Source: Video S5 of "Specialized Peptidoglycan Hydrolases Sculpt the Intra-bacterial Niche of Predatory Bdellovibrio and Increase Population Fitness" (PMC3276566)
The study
Bdellovibrio bacteriovorus HD100 is a small bacterium that enters the periplasm of other Gram-negative bacteria and grows there. The authors study two of its genes that resemble dacB/PBP4 peptidoglycan-cutting enzymes. They delete them, film predators with E. coli or Acinetobacter baumannii prey, and test one of the proteins directly.

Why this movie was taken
It belongs to the wild-type time-lapse series comparing two prey species whose peptidoglycan differs in cross-linking (about 33% in E. coli, 61% in Acinetobacter). It shows one wild-type predator and an A. baumannii prey cell, on the right, with another A. baumannii cell beside it. Phase contrast, 100x objective, no fluorescent marker; single panel. Cells lie on a buffered agarose pad. The methods give one image per minute, starting after about 10 min of mixing (described for E. coli prey; presumably the same here). Playback is 7 frames per second; no clock is printed and some file frames are repeats. Scale bar 2 µm.

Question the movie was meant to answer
What happens, if anything, to the shape of the attacked prey cell over time, on the side near the predator and on the side near its neighbour?

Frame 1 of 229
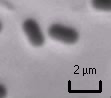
Two Acinetobacter baumannii cells lie close together on the pad, and both still hold the short-rod shape that an intact wall imposes. Each is about 2 µm long and just under 1 µm wide, with straight flanks and rounded poles. Their even, phase-dense bodies suggest cytoplasm that has not leaked. The right-hand cell is the designated prey, and a gap of only a few tenths of a micrometre separates it from its neighbour.

That rod shape comes from the peptidoglycan sacculus, a net of glycan strands joined by peptide cross-links that resists turgor. Bdellovibrio, much narrower than its prey, normally attaches to the outer membrane, squeezes through a small pore into the periplasm, reseals it and digests the host from there. In E. coli, invaded prey typically round up into a bdelloplast, and PBP4-like endopeptidases, which cut cross-links, are candidates for loosening the wall. Acinetobacter's denser cross-linking tests whether wild-type enzymes can still remodel a tougher net, and whether their effect is local or spreads around the cell.

I cannot identify a predator on either cell here, so attachment is unconfirmed; a narrow cell could be out of focus or hidden against the prey. This frame therefore gives the undeformed baseline for both sides of the prey.

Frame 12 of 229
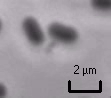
A narrow cell, almost certainly the *Bdellovibrio*, has now reached the prey and meets it end-on, on the long flank close to the pole that faces the neighbour. It is about 0.8 µm long and 0.3 µm wide. It was absent one or two images earlier, and also absent in an equally soft-focused earlier view, so it most likely swam in rather than coming into focus. That makes the first frame a true pre-contact baseline.

Arrival between images fits a predator that, in other work, swims tens of micrometres per second with a single polar flagellum and grips prey with its opposite, piliated pole. One view cannot separate reversible probing from committed attachment, which usually takes minutes.

Both *Acinetobacter* cells keep their rod outline and dense cytoplasm; their slightly softer edges are defocus. Contact alone has therefore not visibly deformed the prey, and any wall-cutting has probably not begun or is too slight to see.

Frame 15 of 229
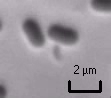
The predator stays on the same stretch of prey flank but has not locked into one posture. Between one recorded image and the next, probably about a minute, its outer end swings through roughly 45°, away from the neighbour, while its prey-facing pole shifts only about 0.3 µm. That suits a cell held by one pole, perhaps through flexible pili, and turned by Brownian motion or remaining flagellar thrust. Release and re-docking between images would look the same, so this is still no proof of irreversible attachment.

The whole *Bdellovibrio*, about 0.9 µm long, remains outside, so entry has not begun. A thin bright band now lies between its tip and the prey; because focus changed too, this could be the prey's phase halo rather than a true gap.

Both *Acinetobacter* cells keep straight flanks and rounded poles. The prey's paler predator-facing flank is matched by similar shading on the neighbour, so it is focus, not local wall damage.

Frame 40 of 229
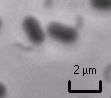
The first contact proves to have been reversible: that predator left the prey's flank, lying alongside as a curved cell and then moving more than a micrometre away. A *Bdellovibrio*, whether the same one or another, then docked end-on at the prey's opposite pole, away from the neighbour. It has kept that site over several images while its free end swung through roughly 60°. One pole is therefore probably anchored, perhaps by pili, and the body pivots on it; this is better evidence for lasting attachment than the flank contact gave.

The neighbour was visited too. Two predators met its lower pole together, then left that position; one narrow cell now lies beside the pole. Such repeated trials suggest that most collisions do not lead to commitment.

The docked predator is still outside, and both *Acinetobacter* cells remain rods, their softer edges being shared defocus. Sustained contact has so far produced no resolvable wall deformation.

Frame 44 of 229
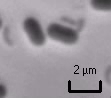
The docked *Bdellovibrio* keeps its hold on the prey's far pole while a second predator arrives beside it. Only one new image separates these views, probably about a minute. Over that step the docked cell's prey-facing end stays at the same shoulder of the pole and its body tilts slightly outward, as expected if one pole is anchored. It still lies wholly outside, so entry has not begun.

The newcomer, about 1 µm long, lies parallel to the prey's long flank, not end-on, and a bright band separates them. It is probably passing or probing, since invasion normally starts from a predator's pole. The narrow cell near the neighbour's lower pole has gone, and a curved cell now lies more than a micrometre to the neighbour's far side; it could be the same one, which would make that visit another failed trial.

Sharper focus now shows the prey's straight flanks and rounded poles clearly, on both the docked side and the side facing the neighbour. Attachment has therefore not yet measurably loosened the wall.

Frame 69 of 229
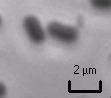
The docked *Bdellovibrio* now looks committed. Over about seven new images, probably some seven minutes, it stays at the same shoulder of the prey's far pole, and the wide swings seen earlier shrink to small tilts. Pivoting on a flexible tether has probably given way to a firmer grip, the stage at which, in other work, predators open an entry pore. It has not visibly entered: about 0.8 µm still projects in the sharper views, and its faint, detached look now is defocus.

The second predator left the prey's flank within about one image, and another touched the neighbour's upper pole just as briefly, so those encounters again failed to hold.

The prey remains a dense rod, but its predator-side flank now seems to dip slightly behind the pole facing the neighbour. The dip appears through several focus levels, while the neighbour keeps straight flanks. This could be the first local wall change, though it is near the resolution limit; the prey has not rounded up.

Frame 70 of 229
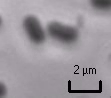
The system shows no change here: the docked *Bdellovibrio*, the prey and its neighbour match the previous view in position, outline and even focus blur. A free-ended predator and a refocused microscope would normally differ at least slightly after a minute, so this is almost certainly a repeat of the same recorded image, with no biological time elapsed.

The stillness therefore adds nothing to the case for a firm grip, and the slight dip on the prey's predator-side flank gains no independent support. The predator still projects from the shoulder of the prey's far pole, and the prey is still a dense rod, including at the pole facing its neighbour. Whether the wall is really yielding near the predator has to be judged from the next new image.

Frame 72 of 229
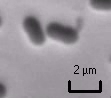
The docked *Bdellovibrio* keeps its polar hold on the prey through this one new image, probably about a minute, and has not started to enter. Refocusing shows its inner end running onto the shoulder of the prey's far pole, which supports the earlier view that its detached look was defocus. Roughly 0.7-0.8 µm still projects, so any pore would be at the opening stage, which phase contrast cannot show.

The slight dip on the prey's predator-side flank persists in this independent, sharper view, so it is less likely to be blur. Its cause is less certain: it lies near mid-cell, not at the docking site, and the opposite flank may also curve in faintly. An early division constriction could therefore explain it as well as wall-cutting by the predator.

The prey is still about 2 µm long, with a rounded pole facing the neighbour, and the neighbour stays straight-sided. The prey's wall still holds a rod.

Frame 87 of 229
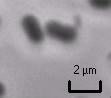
The docked *Bdellovibrio* holds its place on the shoulder of the prey's far pole through about four new images, probably some four minutes, but still has not visibly entered. Roughly 0.7 µm projects throughout, in sharp and soft views alike. Its body turns gradually from leaning away from the neighbour to nearly upright or leaning slightly toward it. The grip therefore still lets the cell pivot, or the flexible predator bends above a fixed pole. Any pore-opening is probably happening at the hidden contact, where phase contrast cannot show it.

The prey has not rounded up or shortened. The shallow step on its predator-side flank remains, and looks stronger at the end only as focus softens, so I would not call it deeper; early division and local wall-loosening both remain possible. The pole facing the neighbour fades, but the shading shifts in both *Acinetobacter* cells, so this is focus, not leakage. The neighbour remains a straight rod, and the gap between them persists.

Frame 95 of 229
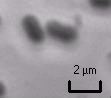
The docked *Bdellovibrio* stays outside the prey and holds still through the two new images here, probably about two minutes. Its free end and its contact at the shoulder of the far pole both keep their places, and about 0.7 µm still projects, so the body is not shortening as it would during entry. Two images are too few to tell a stiffer hold from a pause in the slow turning seen earlier. In other work, predators wait like this while opening a pore in the outer membrane and wall; that probably applies here, but the contact cannot be resolved.

The predator looks fainter, but both *Acinetobacter* cells soften with it, so this is focus drift, not loss of its contents or passage into the prey. The prey remains a rod with the same shallow step on the predator-side flank. It looks slightly larger than a few minutes ago, but so does the neighbour as its edges blur, so wall-cutting cannot be read from this interval. The pole facing the neighbour is still rounded, and a narrow gap remains.

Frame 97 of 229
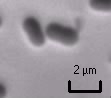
The prey has begun to yield while its docked *Bdellovibrio* is still outside. Sharper focus allows a fair comparison with the last view of this kind, about seven minutes earlier: both halves of the prey are some 5% broader, now about 0.95-1.0 µm, and the cell is slightly longer, while the neighbour in the same focus has kept its width. The change is close to the resolution limit, but it is what early wall relaxation should look like, since cutting cross-links would let turgor widen a rod.

In this one new image, probably about a minute on, the predator's inner end again runs onto the shoulder of the far pole, and roughly 0.7 µm still projects. Its fainter look just before was therefore defocus and not passage into the periplasm.

The shallow step near mid-cell survives the refocus and the opposite flank also bends in slightly, so the waist is probably real. Division would explain its position, and the two halves broadening more than the wall between them would sharpen it. The prey's neighbour-facing pole remains rounded, across a gap narrower than at the start.

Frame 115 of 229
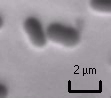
The prey goes on broadening slowly while the *Bdellovibrio* stays docked outside through about five new images, probably some five minutes. Through similarly sharp views each half of the prey widens by another few percent and its outline grows by roughly 6%, about twice the neighbour's growth. A wall being loosened ahead of entry would behave this way, probably through enzymes released at the contact. Growth could add length, and the neighbour does lengthen slightly, but it would not normally widen a rod.

The predator's inner end stays on the shoulder of the far pole and roughly 0.7 µm still projects, so its body is not yet passing into the periplasm. Its outer end tilts only slightly, and its fading and sharpening follow the *Acinetobacter* cells' focus.

The shallow mid-cell waist does not deepen. It was not evident in the sharp early views, so it developed after docking, as the wall on either side broadened; a stiffer division zone could hold the middle in. The neighbour-facing pole is still rounded, the narrow gap persists, and the small displacement shared by all cells is stage drift.

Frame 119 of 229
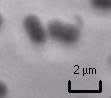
The docked *Bdellovibrio* keeps its hold on the prey's far pole and still has not entered. Only one new image separates these views, probably about a minute. The predator now shows its comma-shaped body: the inner end still meets the shoulder of the pole, while the outer end leans toward the neighbour, roughly 0.2 µm from its previous line after allowing for the shared drift. About 0.8 µm remains outside, so nothing suggests passage into the periplasm. A curved cell pivoting or rolling on an anchored pole would look like this, although the refocus may simply have revealed the curve. The grip is therefore probably not completely rigid.

Shading has reversed across both *Acinetobacter* cells, which could exaggerate the prey's mid-cell step and the bluntness of its neighbour-facing pole. Focus does not explain its girth: compared with an equally soft view about seven minutes earlier, both halves of the prey are some 7% broader, while the neighbour is broader by only about 3%. The loosening of the prey wall therefore extends well away from the docked pole, although the prey has not rounded or shortened.

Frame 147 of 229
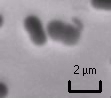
The prey wall is relaxing well before entry: it is now clearly broader than its neighbour, while the docked *Bdellovibrio* is still outside. Against the last comparably sharp view, about nine minutes earlier, both halves of the prey have widened by roughly a tenth, to about 1.1-1.15 µm, and the neighbour has barely changed. The prey has also become paler, while the neighbour stays dark in the same focus, so its contents are probably being diluted, or the cell flattened, as the envelope gives way. It has not shortened into a bdelloplast.

Through about eight new images, probably some eight minutes, the predator's inner end remains on the shoulder of the far pole while its curved outer end settles about 0.2 µm closer to the prey's flank. The comma shape persists as focus sharpens, so it is real, and about 0.8 µm still projects.

The prey's waist now shows on both flanks, between two swollen halves, and its neighbour-facing pole is broad but convex. The neighbour shows a faint mid-cell indentation too. A waist in an undocked cell favours a division zone; in the prey that zone would be stiffer wall that swells less.

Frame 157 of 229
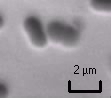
The docked *Bdellovibrio* is most likely still in its long attached phase, with no sign of entry over two new images, probably about two minutes. It fades gradually from a crisp comma to a faint smear, but a similar length still projects from the same shoulder of the prey's far pole, without the stepwise shortening that passage into the periplasm should give. Shading shifts across both *Acinetobacter* cells at the same time, so defocus explains the fading.

The prey keeps the breadth it has gained, about 1.1 µm in each half against about 0.9 µm for its neighbour. The two cells started almost equally wide, so natural cell-to-cell variation does not account for the difference, and wall relaxation remains the better explanation. The prey is about 2.1 µm long and has not rounded up. Its waist looks shallower, but blur alone would soften it. The neighbour-facing pole looks flatter; similar bluntness came and went with focus before, so I would not yet read this as remodelling.

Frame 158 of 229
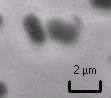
The prey's middle now gives way while the *Bdellovibrio* still holds the far pole from outside. Over this one new image, probably about a minute, the prey becomes broader and much less waisted, about 1.2 µm across its middle, while the neighbour in the same focus stays slim. An equally soft view some eight minutes earlier still showed a middle near 1.05 µm, so the widening is more than blur, although the sudden loss of the waist in a single step is partly due to the refocus. The swelling that began in the two halves is therefore probably spreading into the stiffer mid-cell wall, as cross-link cutting under turgor would do.

The predator's fading in the previous view was defocus and not entry: its comma shape reappears, with the inner end merging with the same shoulder of the pole and the free end hooked back toward the neighbour. About 0.8 µm still projects. The prey has not clearly shortened, and its neighbour-facing end is blunt, which a sharper view must confirm.

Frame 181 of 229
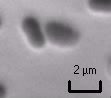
The *Bdellovibrio* has most likely entered the prey at last, through the far-pole shoulder it held for so long. Its projecting comma keeps its length at first, then shortens stepwise to a stub and a small nub before disappearing, over about six new images, probably some six minutes. The shortening starts while both *Acinetobacter* cells keep a similar focus, so this is not another fade from defocus. Gradual loss at one fixed point also makes detachment unlikely, though part of the body could have folded against the pole.

The prey wall, already loosened while the predator was outside, now loses its waist and becomes an ovoid, broad toward the neighbour and tapering toward the entry pole. Cross-link cutting in the periplasm, probably by PBP4-like enzymes, would let turgor bulge the wall like this, well beyond the entry site. The neighbour-facing end has changed too: a rounded pole has flattened into a broader face that runs along the neighbour's flank across a narrow gap, perhaps constrained by the neighbour, which remains a slim rod. The prey is still a little over 2 µm long, so rounding is incomplete.

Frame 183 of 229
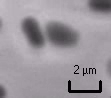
The prey keeps its relaxed, widened form over this one new image, probably about a minute, and no *Bdellovibrio* projects from the far-pole shoulder. The predator's absence now holds at a second focus level, which strengthens the case for entry, although its body cannot be seen inside the dense prey.

The ovoid also survives the refocus: the prey is roughly 1.3 µm across and about 2 µm long, while its neighbour stays a slim rod under the same blur. Wall relaxation therefore fits better than focus. The neighbour-facing side is flattened and runs nearly parallel to the neighbour's flank, as if a softened wall under turgor were bulging until it met resistance. A thin gap remains visible, so direct pressing is unproven.

The entry pole looks blunter than just before, but halos changed throughout the field, so I would not call this further rounding. The prey's contents remain dense, arguing against gross lysis.

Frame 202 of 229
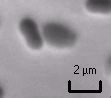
The invaded prey keeps its remodelled wall through about five new images, probably some five minutes, with little further rounding. It remains about 2 µm long and 1.3-1.4 µm across its broad half, and no predator reappears outside the entry pole. This persistence through changing focus favours established invasion over a brief bend or detachment of the *Bdellovibrio*, although the predator still cannot be seen inside.

Relaxation remains uneven. The neighbour-facing end stays broad and blunt, following the line of the neighbour's flank, while the entry end stays narrower. Sharper views show a shallow step where the two meet, on the flank where the predator had projected, so the earlier contour was not entirely smoothed. Uneven cross-link cutting, residual division-site stiffness or the predator's body could explain it.

The gap to the neighbour looks slightly narrower but remains open, so flattening by contact is plausible but unproven. The neighbour stays a slim rod with a faint waist, and the prey's dense contents still argue against gross lysis.

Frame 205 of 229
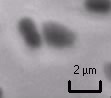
The invaded prey keeps its uneven, partly rounded form through this one new image, probably about a minute, so wall remodelling appears to have slowed or paused. It is still roughly 2 µm long and 1.3-1.4 µm across its broad half, tapering toward the entry pole, and no *Bdellovibrio* has reappeared outside. The step on the predator-side flank is now hard to see, but all the cells have softened, so it may be blurred and not smoothed away.

The neighbour-facing side remains flat and parallel to the neighbour's flank, while the gap looks open along its whole length. That weakens my earlier impression of narrowing, which focus could have produced. If the gap is real, the flat side is not being pressed directly at this moment; it could have been shaped by earlier contact, by a thin layer of material between the cells, or by stiffer wall there. The neighbour stays a slim rod, so relaxation remains confined to the invaded cell.

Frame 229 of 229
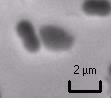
The invaded prey ends the movie as an incomplete, lopsided bdelloplast, its remodelling slow or stalled over about six more images, probably some six minutes. It is still a little over 2 µm long and about 1.4 µm across its broad half, and no *Bdellovibrio* has reappeared outside. As focus sharpens, the predator-side flank again bends inward near the narrower entry end, so that step had been blurred, not smoothed away. The cut wall probably keeps some stiffness there, or the hidden predator shapes it.

The neighbour-facing side remains broad and flat along a narrow, apparently open gap, so the neighbour may limit bulging, but direct pressure is unproven. The uninvaded neighbour stays slim but has lengthened by more than a tenth since the start and now shows a clear waist, as does another *Acinetobacter* nearby. Division is therefore probably proceeding slowly on the pad, which supports a division zone as the origin of the prey's earlier waist.

Wild-type *Bdellovibrio* therefore appears able to relax this highly cross-linked wall well beyond the entry site, without full rounding here. The prey looks paler than its neighbour, but gross lysis is not evident; which enzymes acted cannot be told from this movie.

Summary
Wild-type *Bdellovibrio* attaches to a prey cell by one pole, enters the periplasm and cuts peptidoglycan, so turgor can reshape the weakened wall. Each image is held for three or four file frames, giving 65 images, so at one image per minute the movie covers about 64 minutes.

At about 4 minutes a predator touched the prey's flank and then left. By about 8 minutes one, perhaps another, had docked at the prey's far pole. It stayed outside for nearly 40 minutes, at first swinging widely and later mostly tilting. A pore was probably being opened then, but the contact was never resolved.

The prey kept its rod width for the first part of that wait. It was slightly broader by about 28 minutes (frame 97) and clearly broader and paler by about 42 minutes (frame 147), as two swollen halves with a waist between them. The waist was largely lost at about 45 minutes (frame 158). The predator was outside throughout. Its projecting body then shortened and was gone by about 51 minutes (frame 181), most likely by entry. The prey ended as a lopsided ovoid, about 1.4 µm wide against 0.9 µm at first. Its neighbour stayed slim.

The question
The movie answers this partly. It clearly shows that the prey changes shape: a rod in frame 1, slowly broadening from about frame 97, plainly wider in frames 147 and 158, and an incompletely rounded ovoid from frames 181 to 229. On the predator's side, the prey kept a narrower, tapered end, and the flank where the predator had projected still bent inward at the close (frames 202 and 229). On the neighbour's side, the pole stayed convex while it widened, then became broad and flat during entry (frames 158 to 181), running parallel to the neighbour's flank. The gap had narrowed from about 0.45 to 0.2 µm before that flattening. The neighbour may therefore limit the bulge, but a thin gap stays visible, so pressing is unproven. Focus blurs the exact onset of widening, but the neighbour, in the same focus, shows no comparable change. One prey cell cannot show what is typical or identify the enzymes.

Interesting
1. The prey widened gradually before the predator visibly entered, by about a quarter between frames 44 and 157 in the half farthest from the predator, against less than a tenth in the neighbour. Enzymes delivered from the attached predator probably loosen the wall early and travel around the cell. In the study's other wild-type *Acinetobacter* attack (Video S2) the prey also widens with its predator still outside. Two secreted endopeptidases, Bd0816 and Bd3459, have been assigned this rounding in other work (PMC4686830). Widening before entry is fairly certain; its cause is not. Labelled predators and a prey membrane dye would order the events; the dacB-like mutants would test the enzymes.

2. The prey widened without shortening: its projected area grew by about 60% by frame 202, against about 20% in the neighbour, and it became paler, already before entry. It may have swollen as the wall stretched and its contents were diluted, not merely rounded at constant volume. Widening is fairly certain; swelling is not, since the cell could have flattened. Three-dimensional imaging with cytoplasmic and periplasmic markers would measure both volumes.

3. The uninvaded neighbour gained a clear waist and lengthened by about 15%, so division probably progresses slowly on the buffer pad. The prey's own waist appeared as its halves swelled around a middle that gave way later, and a stiff division zone might explain this and the residual step. In *E. coli*, septal wall left uncut holds invaded prey in a dumbbell, and wild-type predators secrete an enzyme that cleaves it (PMC10127604). Low confidence for this cell. Labelled FtsZ and fluorescent D-amino acids, in dividing and non-dividing prey, would test this.

